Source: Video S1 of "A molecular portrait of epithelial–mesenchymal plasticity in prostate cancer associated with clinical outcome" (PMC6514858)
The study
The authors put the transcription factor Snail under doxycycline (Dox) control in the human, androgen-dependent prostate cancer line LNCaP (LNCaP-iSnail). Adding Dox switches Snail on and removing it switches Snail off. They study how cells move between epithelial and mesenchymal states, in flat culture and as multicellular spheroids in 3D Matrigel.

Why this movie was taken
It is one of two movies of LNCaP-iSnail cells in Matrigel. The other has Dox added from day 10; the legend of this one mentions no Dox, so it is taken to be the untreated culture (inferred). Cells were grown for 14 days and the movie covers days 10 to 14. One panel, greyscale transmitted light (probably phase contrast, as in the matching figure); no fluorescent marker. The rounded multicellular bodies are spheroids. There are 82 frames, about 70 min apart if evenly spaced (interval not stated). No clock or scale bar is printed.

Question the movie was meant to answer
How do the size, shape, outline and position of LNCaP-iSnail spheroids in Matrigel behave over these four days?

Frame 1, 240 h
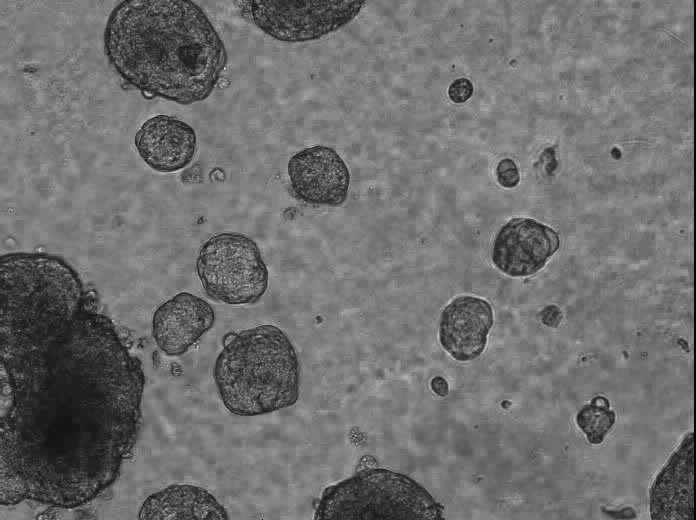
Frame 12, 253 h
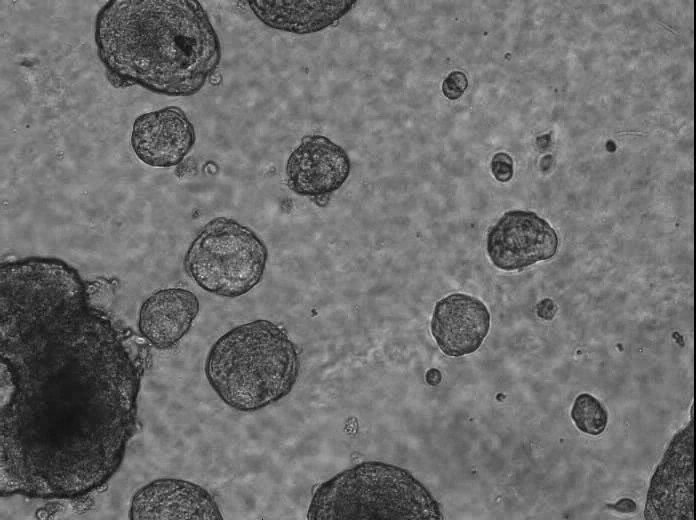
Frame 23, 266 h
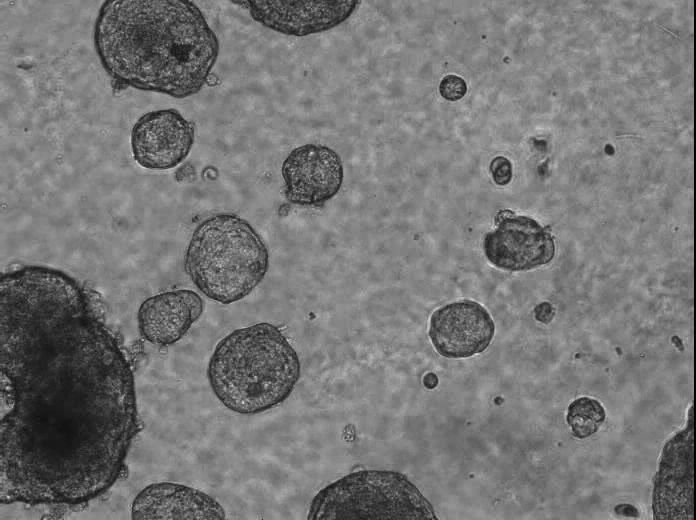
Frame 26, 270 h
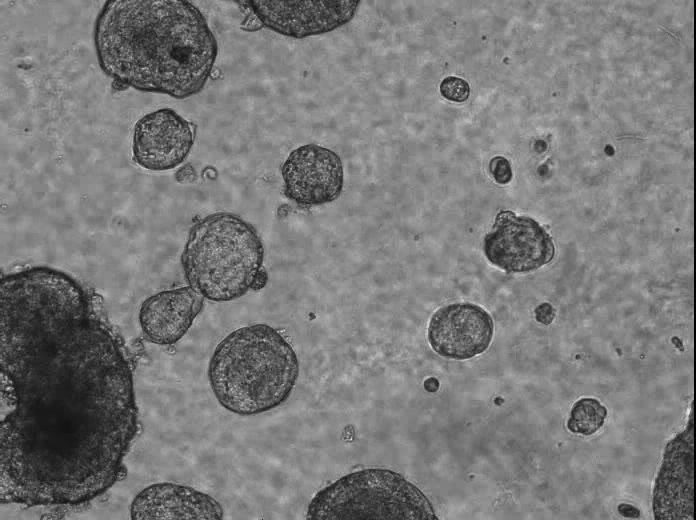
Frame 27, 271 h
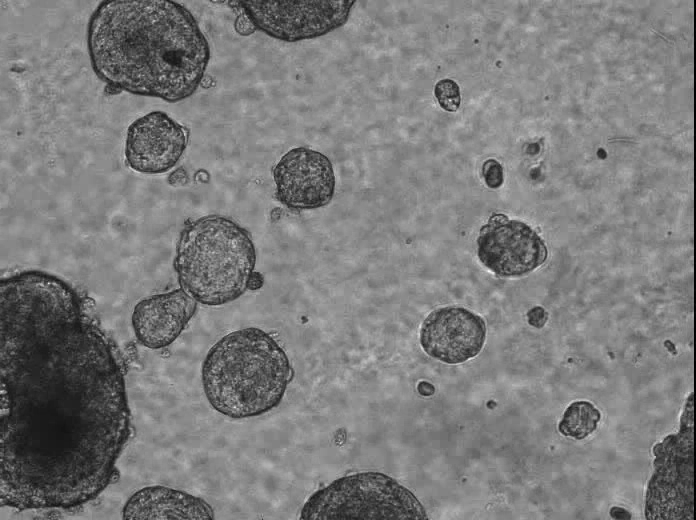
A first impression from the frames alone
A clear lobe faces the future fusion partner for about a day before contact. Seen: from about 242 h to 266 h the smaller spheroid carries a smooth, granule-poor lobe on the side facing the central spheroid, even while the rest of it changes from bean-shaped and lobed to oval. At 267 h this lobe tapers and touches the neighbour. The contact stays narrow to 271 h, then becomes a broad neck by 272-273 h. Established: ordinary blebs last minutes, so a lobe lasting this long is more likely cells or a supported protrusion. Inference: the contact may be directed, by matrix tension between the bodies or by a soluble cue, and the lag may be the time needed to build junctions. Chance orientation remains possible because this is one event.

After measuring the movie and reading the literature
Long-lasting bump precedes merger of two spheroids
In the one merger followed from start to finish, a small cancer-cell ball kept a bump roughly facing a bigger ball for about a day before they touched, but the only other ball with an equally persistent bump kept it facing empty gel for over two days, so aiming is not shown.

What cannot be tested here comes first: there is one merger, no labels, no depth and no second untreated movie, so whether the lobe was aimed is open. The question is whether the movie supports aiming; it does not.

Two untreated (inferred) LNCaP-iSnail spheroids in Matrigel merge. Beforehand, the smaller one bulges by about half its radius at a stable angle in 19 of 19 measurable frames. Contact appears at frame 24 (267 h) as a 15.5 px bridge, stays at 24 px or less to frame 27, then widens to 37 px at frame 28, as first described; field drift at contact is 0.6 px.

The description needs softening. The cap has a visible inner boundary early and just before contact, but between about frames 10 and 18 the bump is the end of an oval body. Texture does not show it to be granule-poor. The tip lies 25-35 deg off the partner early and about 15 deg off later.

Among 7 spheroids profiled, 2 had a bump persisting in at least 90% of frames. One is the spheroid that merged. The other keeps a similar cap, with an inner boundary, facing open gel for about 57 h while its nearest large neighbour lies in nearly the opposite direction. A third unfused body raises a milder cap. So a persistent lobe does not require a partner in front of it. With two cases, one each way, this weakens guidance without excluding it.

Some measurements favour guidance: the merging spheroid has the tallest persistent bump, its tip turns 20 deg toward the partner, and a final beak crosses the gap within 70 min. Facing within 15 deg has about an 8% chance if random, though the case was picked because it fused. Centroid distance rises from 74 to 84 px, then holds at 82-84 px; another distance measure falls 4 px just before contact. The partner's area grows by 40%, which with bump extension can cover the gap lost from frame 8 on, but not the whole history, since the small body first moved away. Strong shortening follows contact, as cohesive tissue would give.

In the Dox movie, 2 of 2 closing pairs are bridged by thin processes, without a day-long lobe; that is another cell state.

The source paper does not discuss fusion in what was read; the Fig S2 image could not be opened. Elsewhere, tumour aggregates in Matrigel coalesce through probe and facilitator cells, some projecting about 31 h before a bridge, others in random directions. At most this is one broader-shaped example of a known kind.

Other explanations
1. Directed protrusion guided by matrix tension or a soluble cue: about 15%. For: rough facing, turn toward the partner, final beak, possible 2-4 px late approach. Against: T's equally persistent lobe faces away; early aim 25-35 deg off; S first moved away (74 to 84 px); 1 event chosen because it fused. 
2. Probe/facilitator-cell coalescence, at least for the final reach: about 15%. For: tapering contact, thickening neck, then shortening from 85 px (f24) to 34 px (f38) between inscribed centres. Against: broad cap, no single cell or cable resolved. 
3. Overlap in depth or focus change as the whole cause: about 3%. Against: the bump is in the outline in 19 of 19 measured frames and the bodies truly merge. Depth may explain why the inner boundary comes and goes. 
4. Ordinary short-lived bleb: about 2%. It holds its side for about 27 h; repeated blebbing at one spot cannot be strictly excluded at 70 min sampling. Large transient clear blebs do occur on another body (frame 5, lower right).

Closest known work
PMC4366230 (opened, passages read): nearest. Tumour-derived aggregates in Matrigel send out 'probe' and 'facilitator' cells after about 100 h; a probe from a smaller aggregate contacts a larger one, a cable thickens and contracts, pulling small into large. It has a section headed 'Probe cells extend from aggregates in random directions'. Same: Matrigel, late timing, small-to-large contact, thickening neck, shortening after contact, protrusions without an opposing partner. Differs: cells and filopodia reconstructed in 3D rather than a broad smooth lobe; the passages returned do not name LNCaP. 
PMC5338862 (opened, passages read): same mechanism in melanoma; a facilitator cell on a small aggregate projects toward the large one from 140 h, with a bridge forming after 171 h, close to the claimed lag. Differs: single cell; aggregate begins moving before the cable. 
PMC8358442 (opened, passages read): early ovarian spheroids coalesce in suspension, mature ones do not; no lobe in the passages read. 
PMC9461702 (not opened, abstract only): spheroid fusion kinetics after contact. 
LEFT AS NEW: only the broad shape of the lobe and the cell line, in one event.

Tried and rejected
Local-variance segmentation merged bodies and was discarded; dark-outline flood segmentation worked. The 'nearest body' angle in a check is unreliable for S (debris taken as nearest), so the partner-centre angle was used. One S frame (f7) put the largest residual at -118 deg, a second bump. Texture tests inconclusive. For T the single highest point jumps to debris or other bumps in about half of the frames, so persistence at a fixed angle was used. Stage jumps at frames 26-27 and 49-52 and illumination changes at 38-40 do not affect pre-contact conclusions. A shared rightward lean of lobes on S, T and R (30, 0, 20 deg) was noted, but n = 3, and D's corner (about 190 deg) points the other way. The idea that growth alone closed the gap was dropped as a firm claim because it fails over the full frame 1-23 window.

